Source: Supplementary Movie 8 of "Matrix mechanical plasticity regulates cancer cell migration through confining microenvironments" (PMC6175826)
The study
The authors embed human breast cancer cells in 3D hydrogels with different mechanical properties, film them live, and test what the matrix, proteases and force-generating pathways do in cell migration.

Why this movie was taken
It is a comparison in a collagen matrix, alongside films with vehicle alone and with another protease inhibitor. MDA-MB-231 cells expressing RFP-LifeAct (red, labels F-actin) are in a 4 mg/mL collagen-1 gel without covalent crosslinks, in medium with serum and EGF, with 10 µM GM6001, a broad-spectrum protease inhibitor. One panel: a 3D rendering of a confocal stack spanning 40 µm. White lines are tracks of cell centroids, already drawn along their length in the first frame; white squares probably mark current centroids. One track is yellow, for a reason not stated. The grid and frame belong to the tracking software. One frame every 20 min; printed clock 0:00 to 18:40 (h:min). Scale bar 100 µm. No red signal is visible in the last frame; the paper does not say why.

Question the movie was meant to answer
How do cells in this collagen gel move, if at all, when proteases are inhibited?

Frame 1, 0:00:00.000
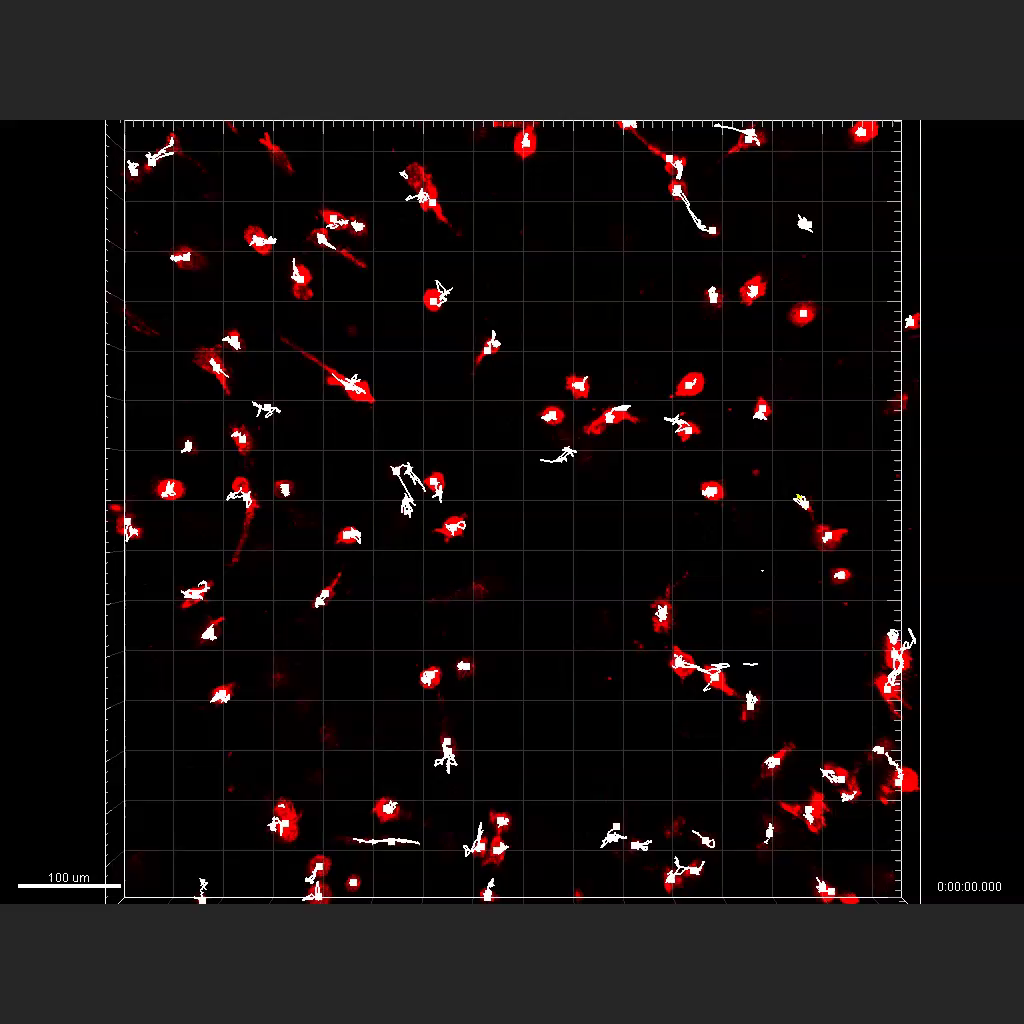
MDA-MB-231 cells are mesenchymal-like, invasive breast cancer cells, here enclosed in a fibrillar collagen-1 network. From other work, such cells extend actin-rich protrusions, grip fibres through integrins and pull with actomyosin. Where pores are narrower than the nucleus, they can cut collagen with metalloproteinases, notably MT1-MMP, or squeeze through and push fibres aside. GM6001 should block most of the cutting by metalloproteinases, though not by every protease class. Without covalent crosslinks, the fibres are probably held by weaker bonds that cells can slide or rearrange. The experiment therefore asks whether force and deformation alone can carry cells through, with serum and EGF supplying motility signals.

At time zero the population is mixed. Many cells are compact and rounded, some with short LifeAct-labelled protrusions, while others are spindle-shaped; one has a thin F-actin-containing process that brings its total length to roughly 110 µm. Inhibited cells can thus hold polarised, extended shapes, but a single frame cannot show whether they are advancing, or which end leads. The pre-drawn tracks preview the outcome: most are tangled within a few tens of micrometres, suggesting local wandering, while a few stretch about 50–65 µm, suggesting more directed movement, unless tracking jumps lengthened them.

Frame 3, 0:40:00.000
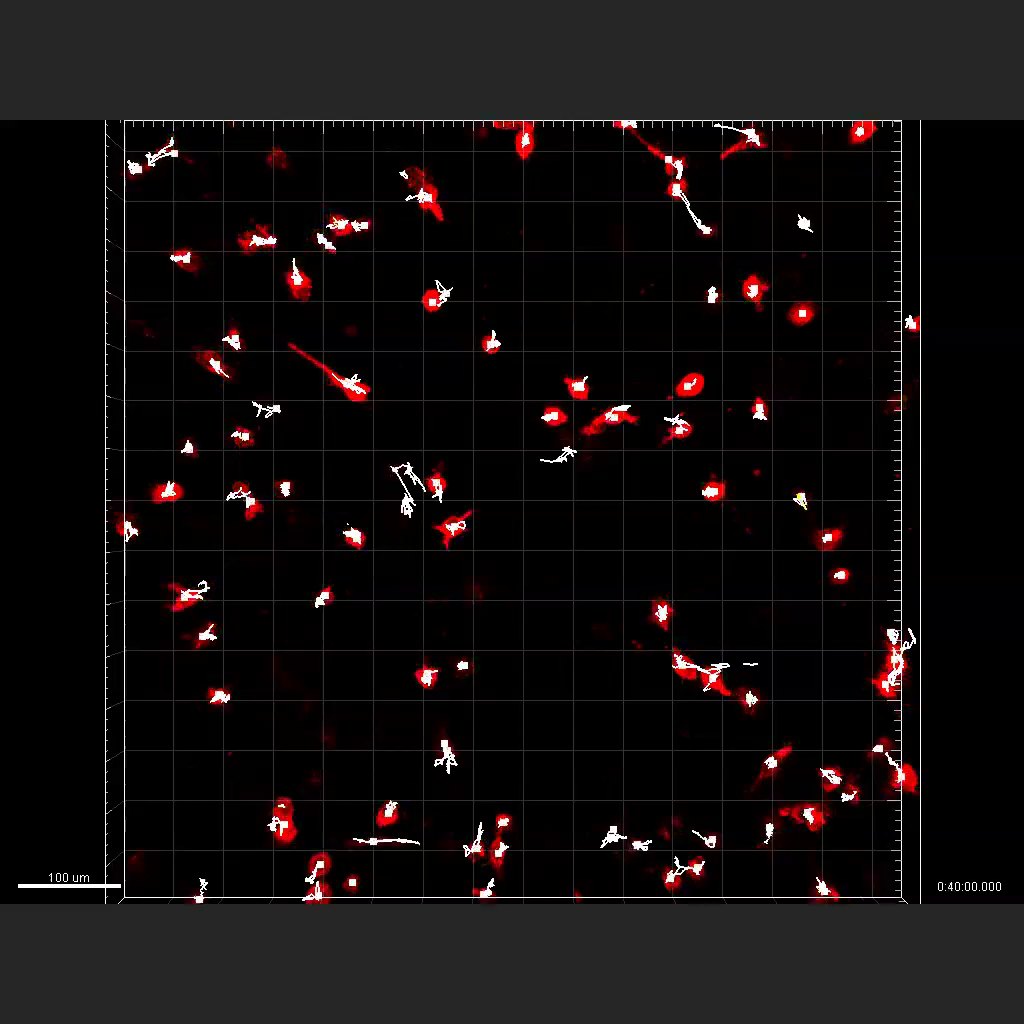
Several cells pull in their long processes while their bodies barely travel, so shape changes much faster than position. One cell's thin process of about 60 µm shortens by roughly half in 20 min and is nearly gone by 40 min; a spindle-shaped cell keeps its process at 20 min, then rounds up. The cell spanning about 110 µm shortens to about 90 µm, drawing in both ends. Its process stays bright in LifeAct, which favours real retraction, although the fainter losses elsewhere could reflect bleaching or a shift in depth.

Retraction probably means integrin grips release while actomyosin pulls the processes in. Other cells extend at the same time: one compact cell grows protrusions at opposite sides, so actin assembly and outgrowth continue with GM6001 present. Most centroids shift only a few micrometres, consistent with probing without advance, but 40 min is too short to call the cells trapped or to blame protease inhibition.

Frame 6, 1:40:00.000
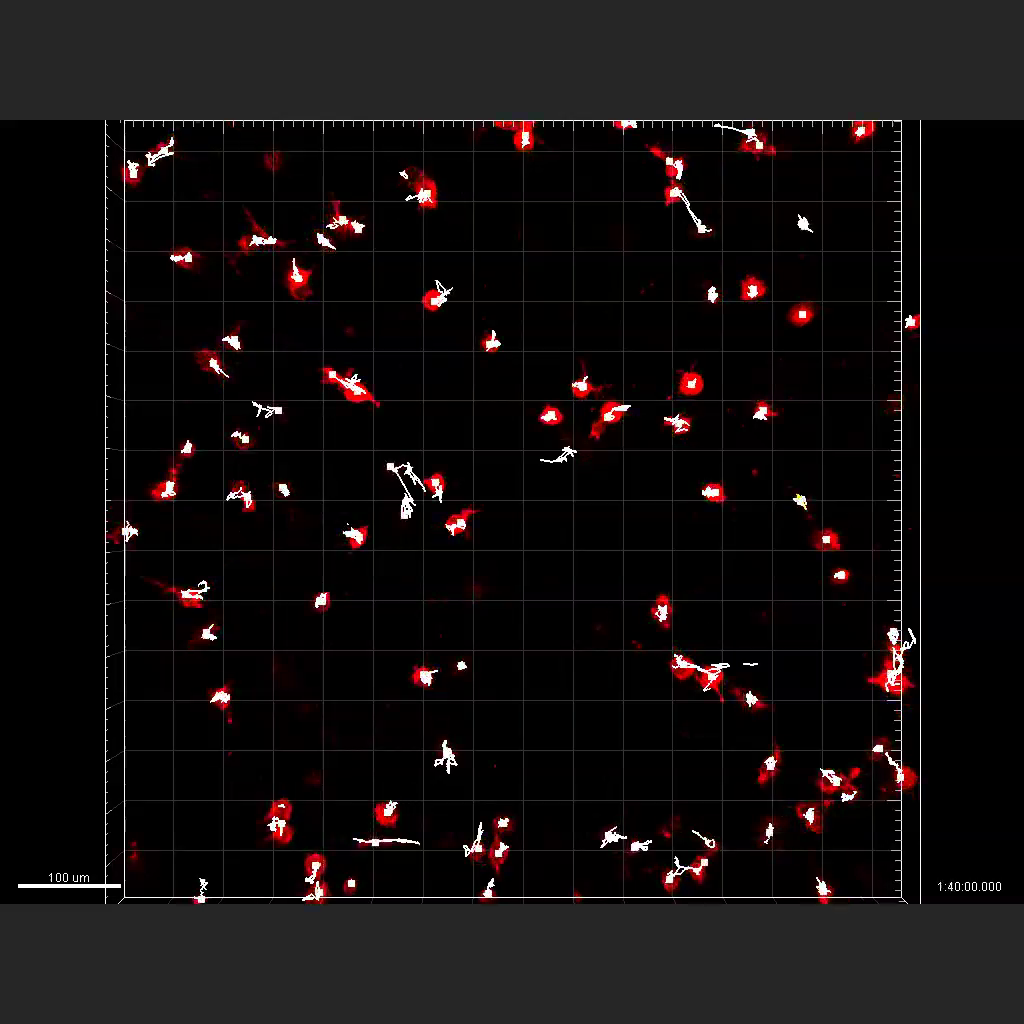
The cells keep remodelling their processes without carrying their bodies forward. The cell that spanned about 90 µm has shortened to about 60 µm, mostly between 1:00 and 1:20. Its body stays almost in place, and a thin tip about 10 µm long appears at the opposite end by 1:40. Had the long process kept a firm grip on a rigid anchor, its shortening should have drawn the body toward the tip. Probably its adhesions slipped, or it reeled in loosely bonded fibres; the unlabelled collagen cannot show which.

Another cell loses a long process in the same 20 min and a neighbour shortens its tail by about 10 µm, while a third grows a thin process of about 40 µm. Protrusion thus continues with GM6001, but few extensions become anchored leading edges. A nucleus held in small pores could also resist the pull. The tracker now marks two centroids within the shortened cell, so some track displacement may be a segmentation artefact.

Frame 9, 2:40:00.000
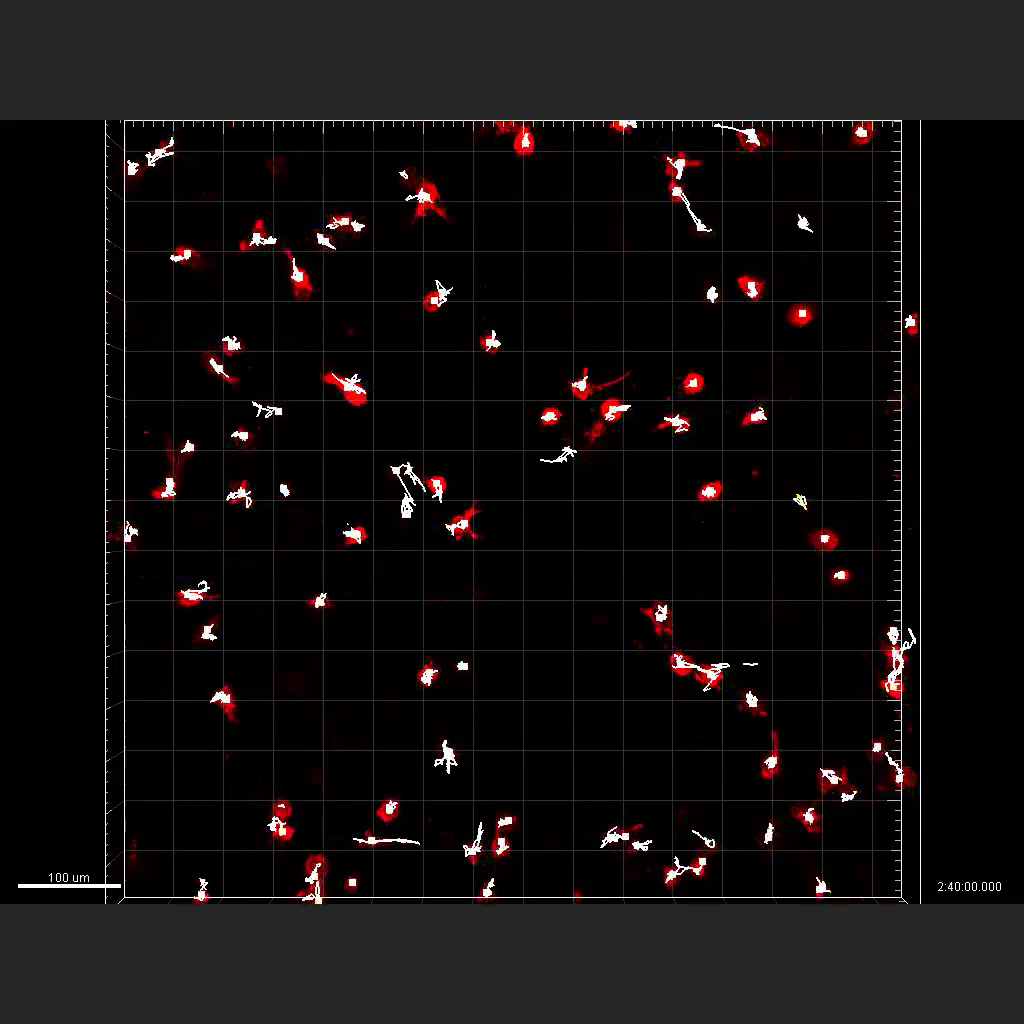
The cells can now build and keep long processes, yet these still do not carry the cell body. One cell's thin F-actin-containing process, already about 20 µm long at 1:40, reaches about 30 µm by 2:00 and about 40 µm by 2:40, so it grows at roughly 0.6 µm/min at first and then more slowly. The body stays within a few micrometres of its starting place. Another extends about 30 µm by 2:20 and likewise stays put. Elsewhere, a process of about 40 µm persists to 2:00 and is gone by 2:20, while compact cells become multipolar. The area of bright LifeAct has by now fallen by about a third since 0:00, so some thin processes may have dropped below visibility rather than retracted.

Protrusion therefore does not look like the limiting step. More likely, traction is too weak or too divided among competing processes, or pores that cannot be widened by proteolysis hold back the nucleus. LifeAct cannot separate these, and the inhibitor's role needs the vehicle comparison.

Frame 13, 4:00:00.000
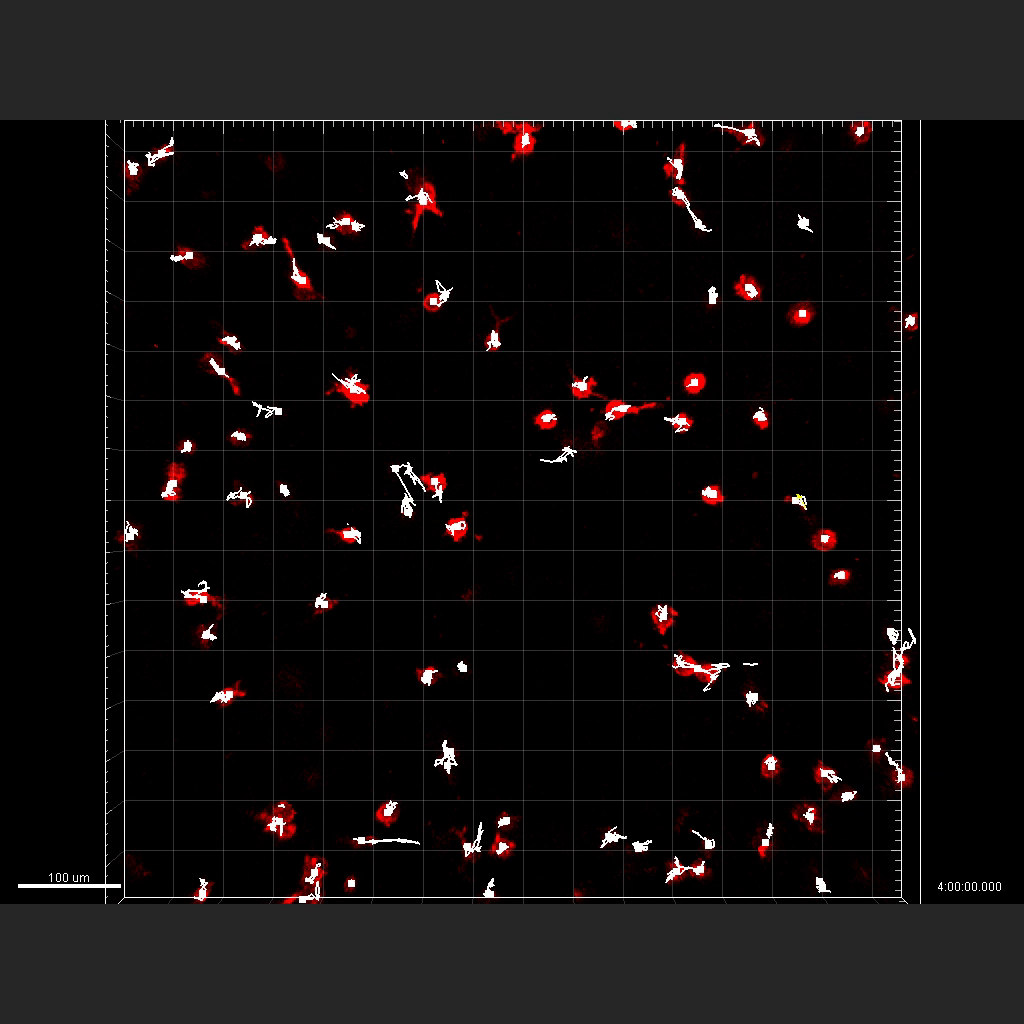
The cells turn over their processes within about an hour while most bodies stay put, so polarity forms but rarely lasts. One compact cell draws in its process of about 40 µm, roughly halving it by 3:00 and losing it by 3:20. Its neighbour, with only a short stub then, extends it from 3:40 and reaches about 50 µm by 4:00. A multipolar cell loses one of its two processes between 3:00 and 3:20, then keeps and lengthens the other. Such turnover suggests that few fronts hold actin assembly and adhesion long enough to dominate, although lost grip could equally end each extension.

Persistence alone is not enough either: a spindle-shaped cell holds its long process throughout, yet its body shifts only a few micrometres. That fits resistance at the nucleus or weak traction, still unresolved here. At 3:20 a second centroid appears about 20 µm from a rounded cell without visible LifeAct, so part of that track's spread is probably artefactual.

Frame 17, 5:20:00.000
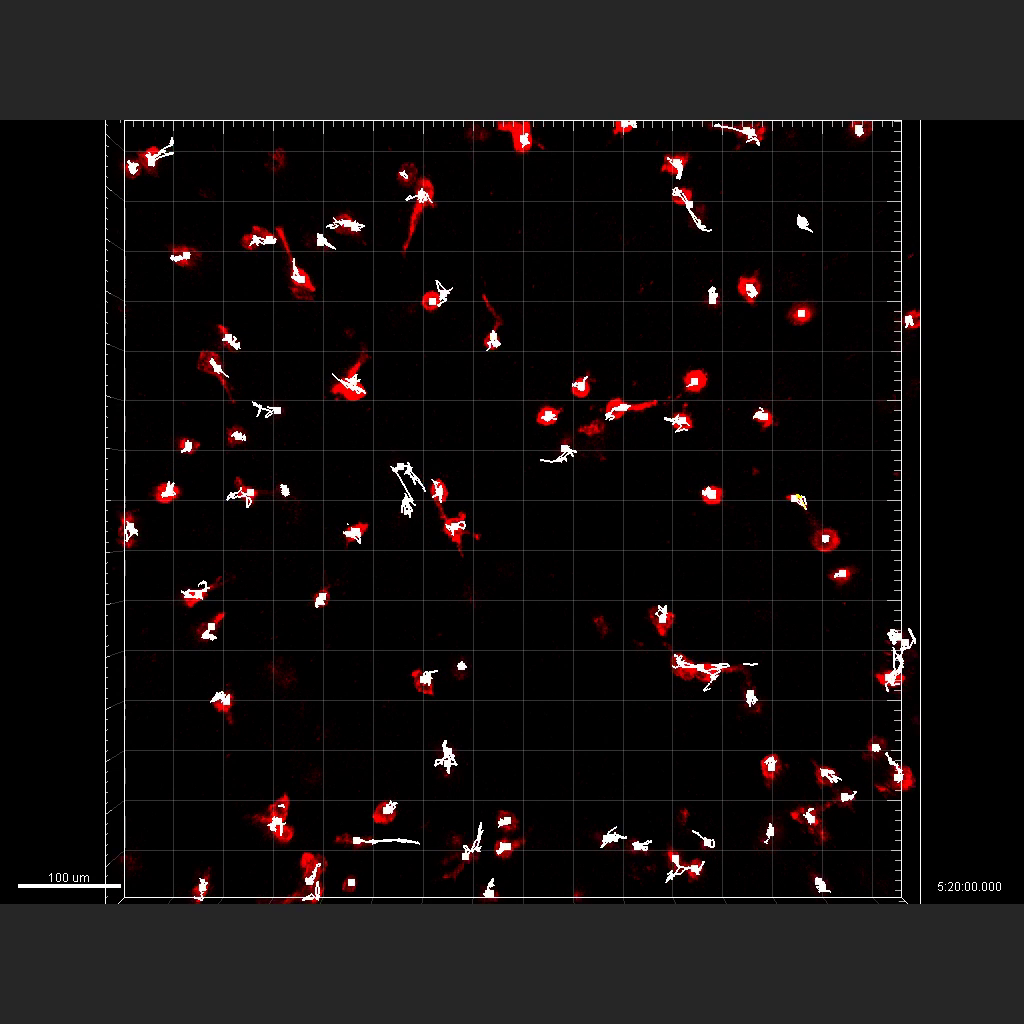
Some cells resolve competing protrusions into one dominant process, yet their bodies still do not follow. A multipolar cell extends its main process from about 35 to 55 µm while its side process shrinks, disappearing between 5:00 and 5:20. Another cell's forked process becomes a single arm of about 40 µm by 4:40 and stays that way. In other migrating cells, a leading protrusion can suppress rivals through membrane tension and competition for actin regulators; something similar probably happens here.

The single-armed cell's body remains within a few micrometres of its starting place, so divided traction alone looks less likely to explain the lack of advance. Weak grip or pores too narrow for the nucleus remain possible. Its marker shifts toward the arm and then returns, probably because segmentation includes part of the process. Elsewhere, a compact cell first probes sideways, then grows an arm of about 35 µm in another direction, while a neighbouring cell loses its process and rounds up.

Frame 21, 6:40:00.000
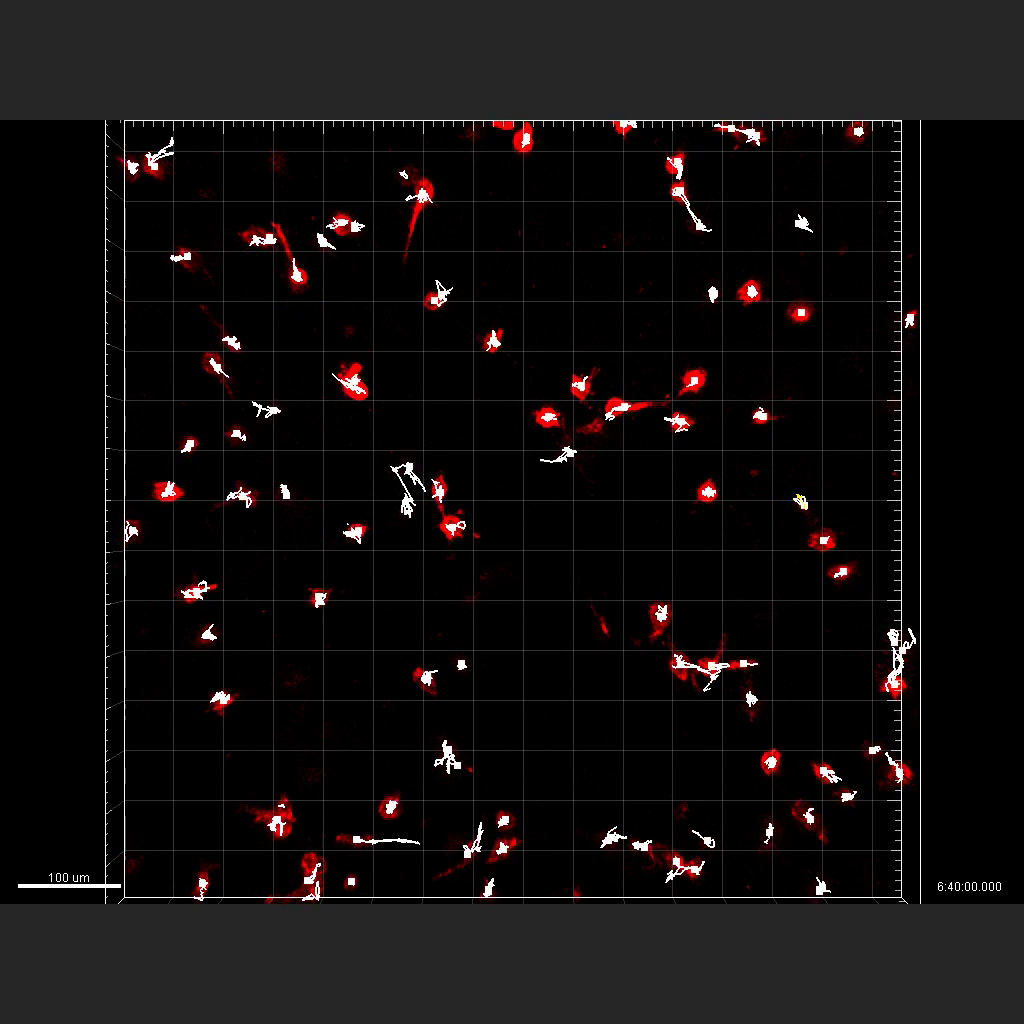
The cells lose even well-established fronts without gaining ground. The single-armed cell's process of about 40 µm roughly halves by 5:40 and is gone by 6:00, leaving a compact cell in place. The cell that had probed sideways and then grown an arm of about 35 µm keeps that arm through 6:20, then draws it into a blunt lobe by 6:40, while its body stays within a few micrometres. The tip probably lost its grip while the rear remained held, but contraction that gathers loose collagen would look similar. Another cell extends a process to about 50 µm by 6:00 and loses it by 6:40.

Stable polarity also fails to move the cell. One cell's process of about 60 µm lengthens by several micrometres, while another cell trims its opposite end and keeps a single process of about 55 µm; neither body follows. Cells can therefore elongate through existing pores, which favours a limit at the nucleus or in traction over one in actin assembly. LifeAct alone cannot decide between these.

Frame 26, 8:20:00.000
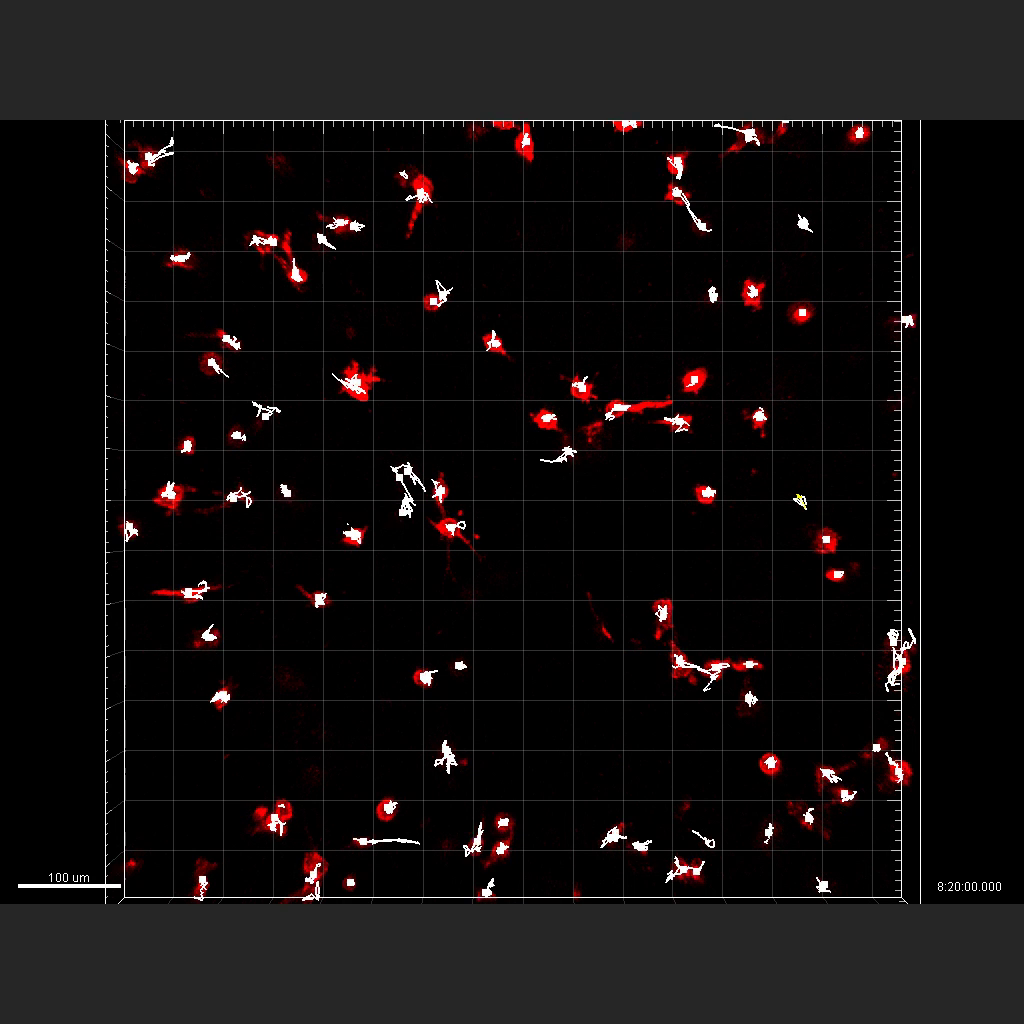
The cells now lose the stable polarity that some had kept for hours, and the bodies still do not follow. One long process holds at about 60–65 µm until about 7:20, then is only about 40 µm by 7:40, as its thin distal part goes, and about 35 µm by 8:20. Its remaining shaft looks thicker, and later beaded. The single process of about 55 µm on another cell also shortens and thickens. This looks like contraction without an anchor firm enough to move the body.

A compact cell sends out two arms more than 100° apart, reaching about 35–40 µm by 8:00. Both collapse into short spikes within 20 min. Losing both together suggests a cell-wide rise in actomyosin contraction, perhaps through RhoA and ROCK, rather than slippage at one tip, though LifeAct does not measure myosin activity.

Actin assembly remains available: another cell grows an arm of about 35–40 µm from 7:00 and keeps it, again without advancing. In a small cluster, one cell's arm lengthens and thickens to about 45 µm, and by 8:00 the tracker marks a second centroid within it.

